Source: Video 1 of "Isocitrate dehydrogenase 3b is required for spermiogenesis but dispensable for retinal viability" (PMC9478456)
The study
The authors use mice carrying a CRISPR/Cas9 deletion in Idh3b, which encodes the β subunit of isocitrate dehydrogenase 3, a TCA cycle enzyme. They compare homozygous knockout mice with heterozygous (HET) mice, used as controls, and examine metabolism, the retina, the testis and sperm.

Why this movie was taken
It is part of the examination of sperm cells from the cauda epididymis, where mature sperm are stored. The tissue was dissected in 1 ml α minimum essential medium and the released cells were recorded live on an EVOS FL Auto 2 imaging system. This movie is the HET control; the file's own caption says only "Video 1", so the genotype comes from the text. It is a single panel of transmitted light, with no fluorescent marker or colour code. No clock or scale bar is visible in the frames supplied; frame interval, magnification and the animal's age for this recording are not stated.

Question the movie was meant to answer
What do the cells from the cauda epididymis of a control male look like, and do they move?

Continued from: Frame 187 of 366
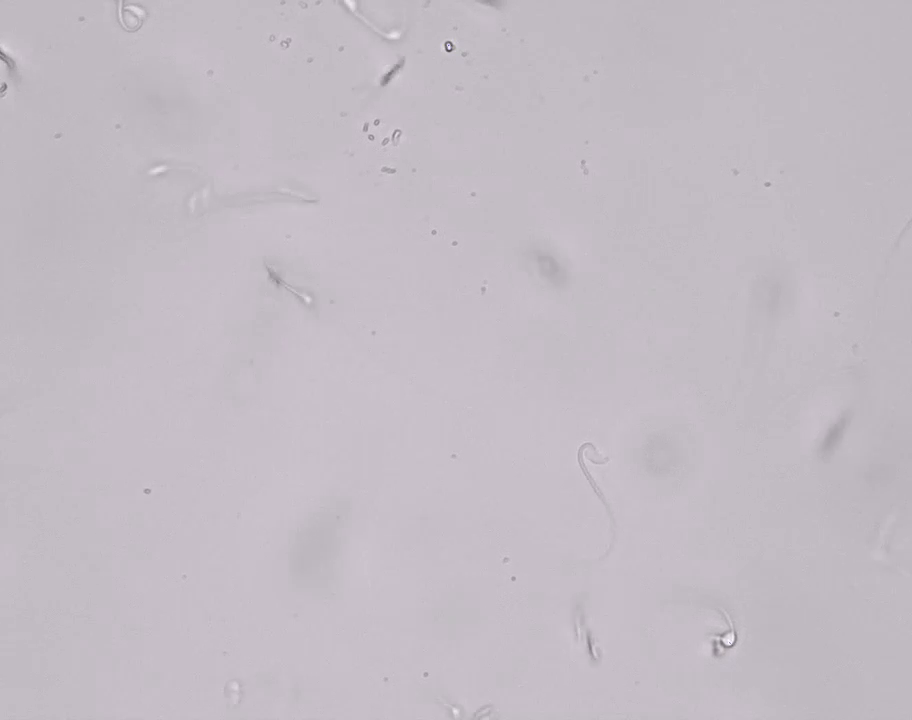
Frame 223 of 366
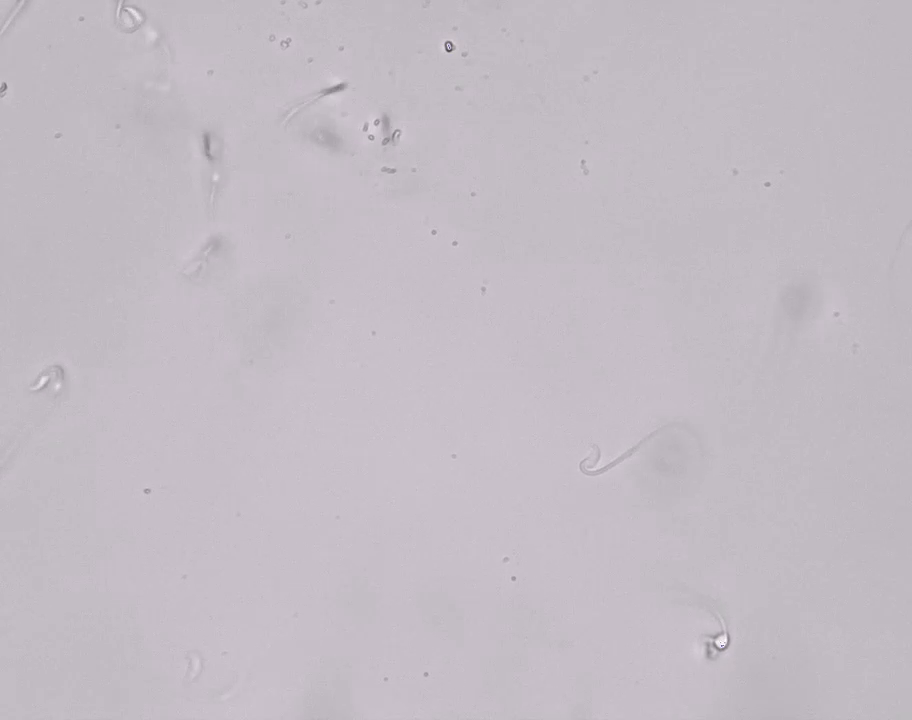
Control sperm that gained no ground earlier can still swim off: the one flipping below the tethered cell works its way to the field's edge and leaves. Its attachment was therefore weak, or it was never attached, and it should not count as lacking effective propulsion.

The central sperm now advances steadily, its tail trailing as its head alternates between edge-on and hooked outlines. A deeper cell turns in behind it and comes into partial focus. Another swims past the particle cluster, and one enters at the edge with its midpiece folded sharply behind the head. Different headings against still particles again point to active flagella.

The tethered sperm turns a little over a quarter turn in the same sense, fastest early on, around a fixed head. Its proximal hook persists, but its far tail now curls more tightly the opposite way. That shape change favours active distal bending over rigid passive rotation, although depth could exaggerate it. The ring-shaped sperm keeps flexing and its loop begins to tilt to a new angle, while the compact cell shifts only slightly.

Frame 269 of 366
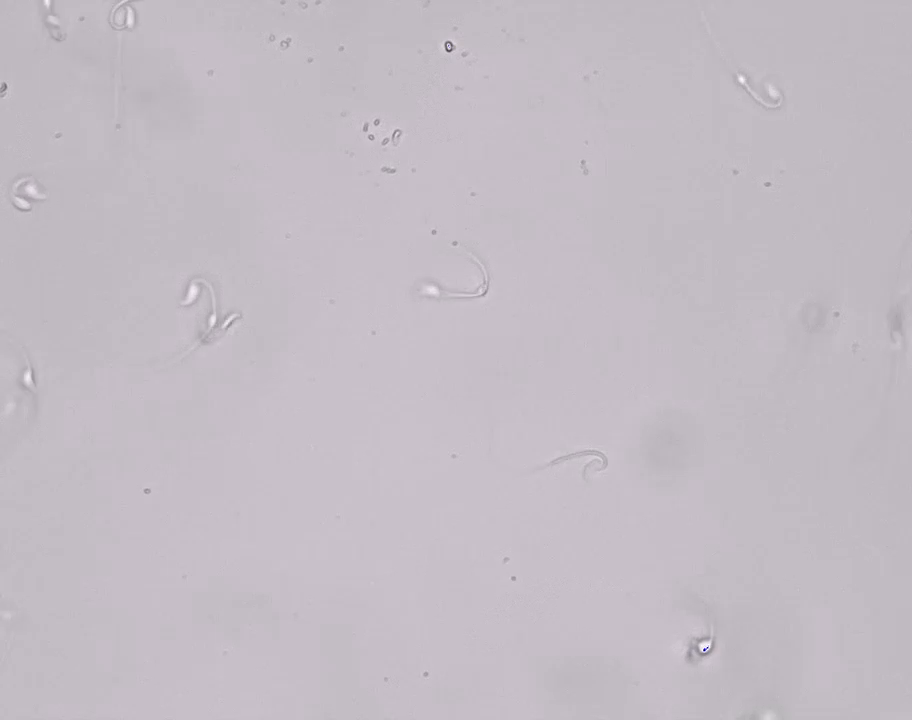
The control sperm continue to swim, and in one the midpiece and principal piece point in different directions. A sperm that works its way clear of the particle cluster, flipping as it goes, carries its flagellum turned sharply at a small bead behind a straighter midpiece. The angle recurs in successive views after flips, and the bead goes first with the head behind, so a lasting kink is likelier than a passing bend. The bead is probably a cytoplasmic droplet, a remnant sometimes carried by cauda sperm, at the midpiece–principal piece junction. In other mouse work, hairpin flagella carry such a droplet and swim backward [PMC9941515].

Another sperm advances steadily from the field's edge, tail trailing, until it overlaps a cell that had stopped and turned almost end-on; adhesion is not established. A newcomer enters head-first, rolling from edge-on to hooked.

The tethered sperm turns nearly half a revolution in the same sense, speeding up late around its fixed head. Its hook persists throughout while the far tail drops from focus, so sustained one-sided bending still fits, with local flow not excluded. The loop of the ring-shaped sperm has turned through well over an eighth of a turn, so its flexing now reorients it too.

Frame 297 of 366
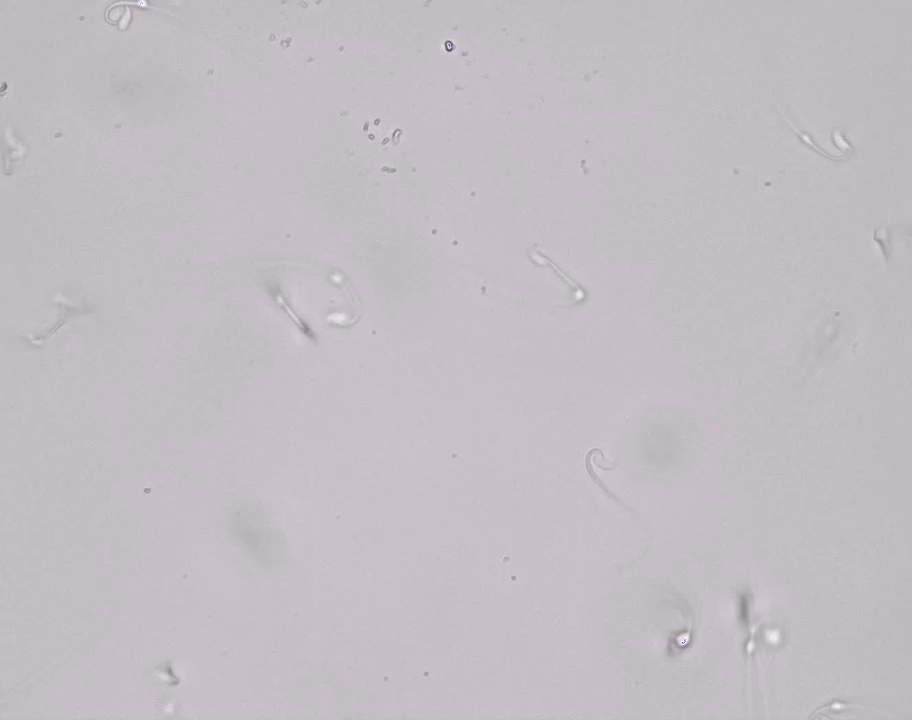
The control sperm carrying the bead at its angled flagellum keeps swimming bend-first: the bead leads and the head trails through successive positions, while its faint tail stays folded back alongside the midpiece. The fold survives further repeated flips, which strengthens the case for a persistent kink. The beating principal piece probably still generates thrust, but with the flagellum doubled back it pushes the junction forward. In mice lacking ODF4, hairpin sperm with a large retained droplet swim backward in this way, driven by a motile principal piece behind an immotile midpiece [PMC9941515]. A bead alone is not enough, though: another sperm with a similar one advances head-first, its tail running behind.

The two overlapping cells now travel onward near each other, swapping relative positions, so firm adhesion is unlikely. Two newcomers enter side by side, tails trailing in parallel.

The tethered sperm turns roughly another third of a circle without reversing, more evenly than before. Its far tail returns to focus, again curved opposite to the hook.

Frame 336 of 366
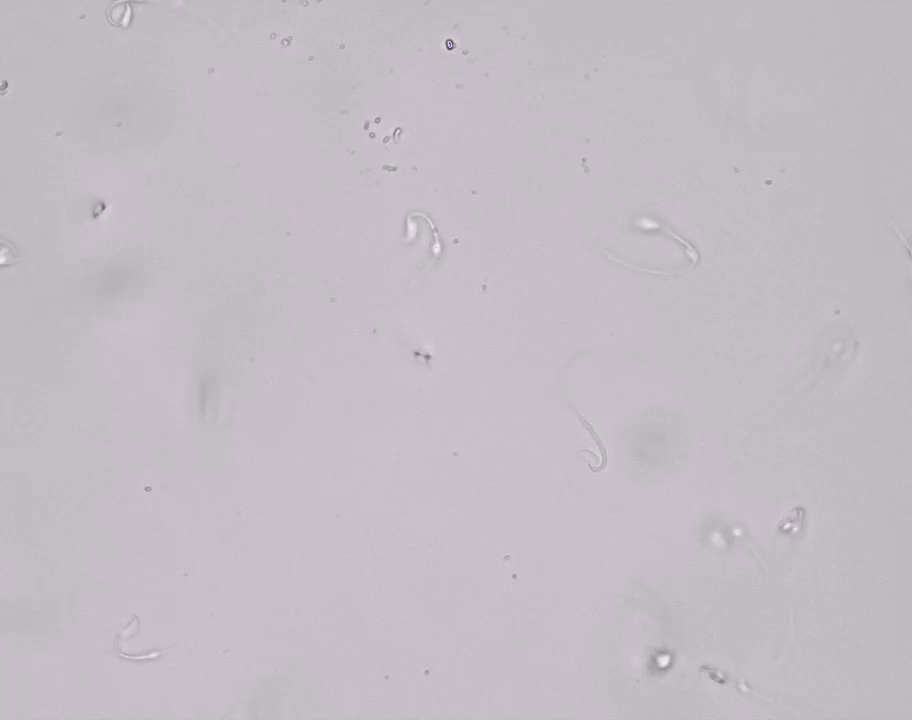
The control sperm with the folded flagellum keeps swimming bend-first. Its bead leads farther into the field, its head trails, and its tail still doubles back after several flips, as a fixed angulation would predict. Other cells with a similar bead, probably also droplets, carry the tail behind instead: one advances out at the field's edge, and one of the central two flexes its midpiece into an arch. A droplet therefore need not lock the junction.

Those central two separate at their heads while their tails converge into a V. One turns from edge-on through a deep curve to almost end-on, so independent beating pulls them apart, though their tails could still touch. The two newcomers likewise advance side by side, then part.

The tethered sperm turns nearly half a revolution in the same sense, fairly evenly, with its hook maintained and its far tail curved oppositely. Such persistence continues to fit a one-sided dynein bias, but cannot exclude local flow.

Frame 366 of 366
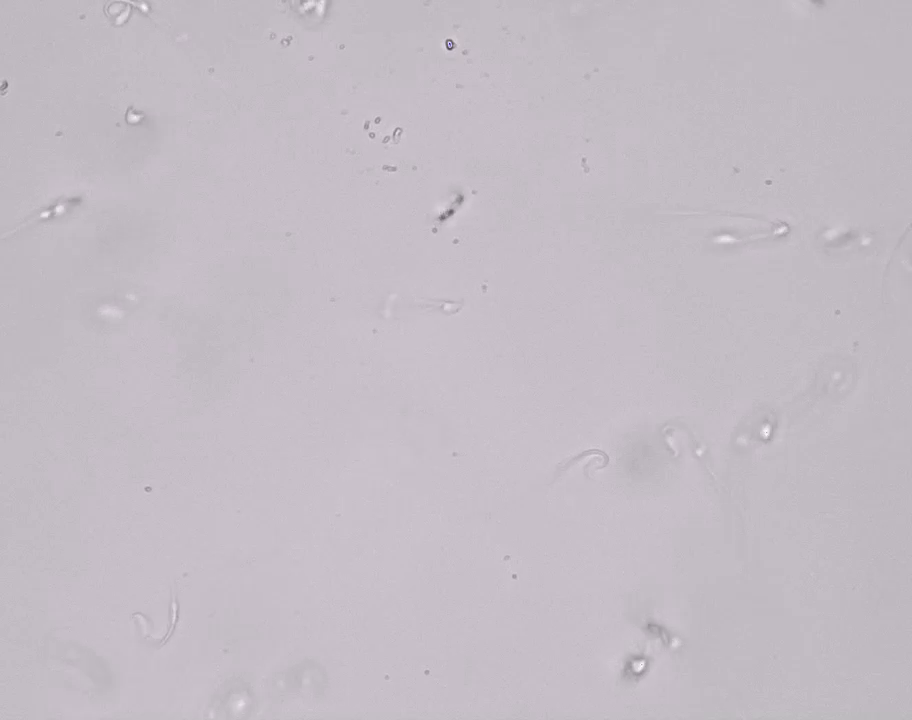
The control sperm keep turning ATP-driven axonemal bending into travel, and the folded flagellum still sets the direction for its cell. Its bead leads onward with the head behind and the tail doubled back through repeated flips, supporting a lasting angulation that still permits thrust.

The two side-by-side newcomers come together again, overlap, then part with their tails free, so close contact again leaves no adhesion. Another sperm swims up to the compact cell and stays beside it. Near the ring-shaped sperm, which is still flexing its loop at the field's edge, a swimming sperm bends its midpiece into a deep arc and steers onto a new heading before turning end-on.

The tethered sperm pivots about another quarter turn, quickly early and then slowly. A second hooked cell, far from it, also pivots, its head turning with the bend behind it, in the same sense. Both hold their bend toward the head's convex back, so they lie on the same face. Other mouse work found that the face held downward sets the direction of tethered spinning [PMC4354980], so a shared beat bias explains the match better than chance local flow, without proving it.

One intact Idh3b copy is therefore compatible with sustained, varied motility; this movie alone cannot show IDH3's contribution.

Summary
Cauda sperm convert ATP into movement through dynein, which slides axonemal microtubules and bends the flagellum. Glycolysis and midpiece mitochondria can both supply that ATP. No clock is given and about three frames in ten repeat the one before, so times are frame numbers.

At frame 1 the control sperm are already dispersed, and by frame 16 several are visibly beating. Free cells swim past particles that stay put, their heads flipping between broad and edge-on, as rolling would produce. Some advance and steer (frames 90–223), while others flip in place. One sperm held near its head keeps a deep bend behind it and pivots as a unit, head included, in one sense from the first frame to the last, about 3.8 turns, while its far tail stays curved oppositely for much of that time. Two sperm joined near their heads beat separately from the start, then move away by frame 132. A sperm stuck on one spot comes free near frame 180. From about frame 245 a sperm folded at a bead swims bend-first. A ring-shaped sperm flexes its loop throughout and turns after about frame 223, but does not travel; a compact one is displaced by a visitor near frame 90 and later creeps. Cells keep entering and leaving, and motility lasts to frame 366.

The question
The movie clearly shows that cells from this control cauda move, and partly what they look like. The recognisable cells are sperm, mostly separate, with hooked heads, a thicker midpiece and a tapering tail, best seen in the tethered sperm (frames 15, 132 and 223); no round cells are evident. The companion Video 2, by contrast, shows fields crowded with round cells and only occasional tailed ones, but its genotype is not stated in what I have. Progressive swimming shows across frames 90–132 and 187–223, and lasting activity through frame 366. Lack of progress here does not mean lack of beating: the attached, ring-shaped and folded cells all move their flagella. Several sperm carry a bead at the end of the midpiece, probably a cytoplasmic droplet. Depth blurs many tails, so normal morphology cannot be scored. Without timing or scale, and with cells exchanging, speed, beat frequency and percent motile are unavailable. One recording cannot show what IDH3B contributes.

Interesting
1. A sperm swims with its bead leading, head and tail folded behind (frames 245–366). The bead is probably a retained cytoplasmic droplet; droplet-bearing hairpin sperm swim backward in Odf4 knockout mice, and about 6% of wild-type sperm recovered after mating there were hairpins [PMC9941515]. Incomplete epididymal maturation or osmotic swelling could cause it. I am fairly sure of the fold, less of its cause. Count hairpins by epididymal region and medium osmolality, and test whether demembranation straightens them.

2. The tethered sperm pivots one way for about 3.8 turns with its hook preserved, and a second hooked cell, lying on the same face, turns in the same sense (frames 325–366). Tethered mouse sperm that cannot roll are known to spin in a direction set by the face held downward [PMC4354980], which fits a one-sided dynein bias. The rotation is clear; its cause is moderately supported. Use high-speed imaging of isolated tethered cells, vary calcium, and compare cells lying on opposite faces.

3. Two sperm lie joined near their heads yet beat on separate schedules, then leave together (frames 1–132). Adhesion could alter their swimming, and tethered duos are known to swim narrower paths in some cases [PMC4354980]; overlap is possible, so confidence is moderate. Stain heads and membranes, image in three dimensions, and compare paired with single-cell speeds.

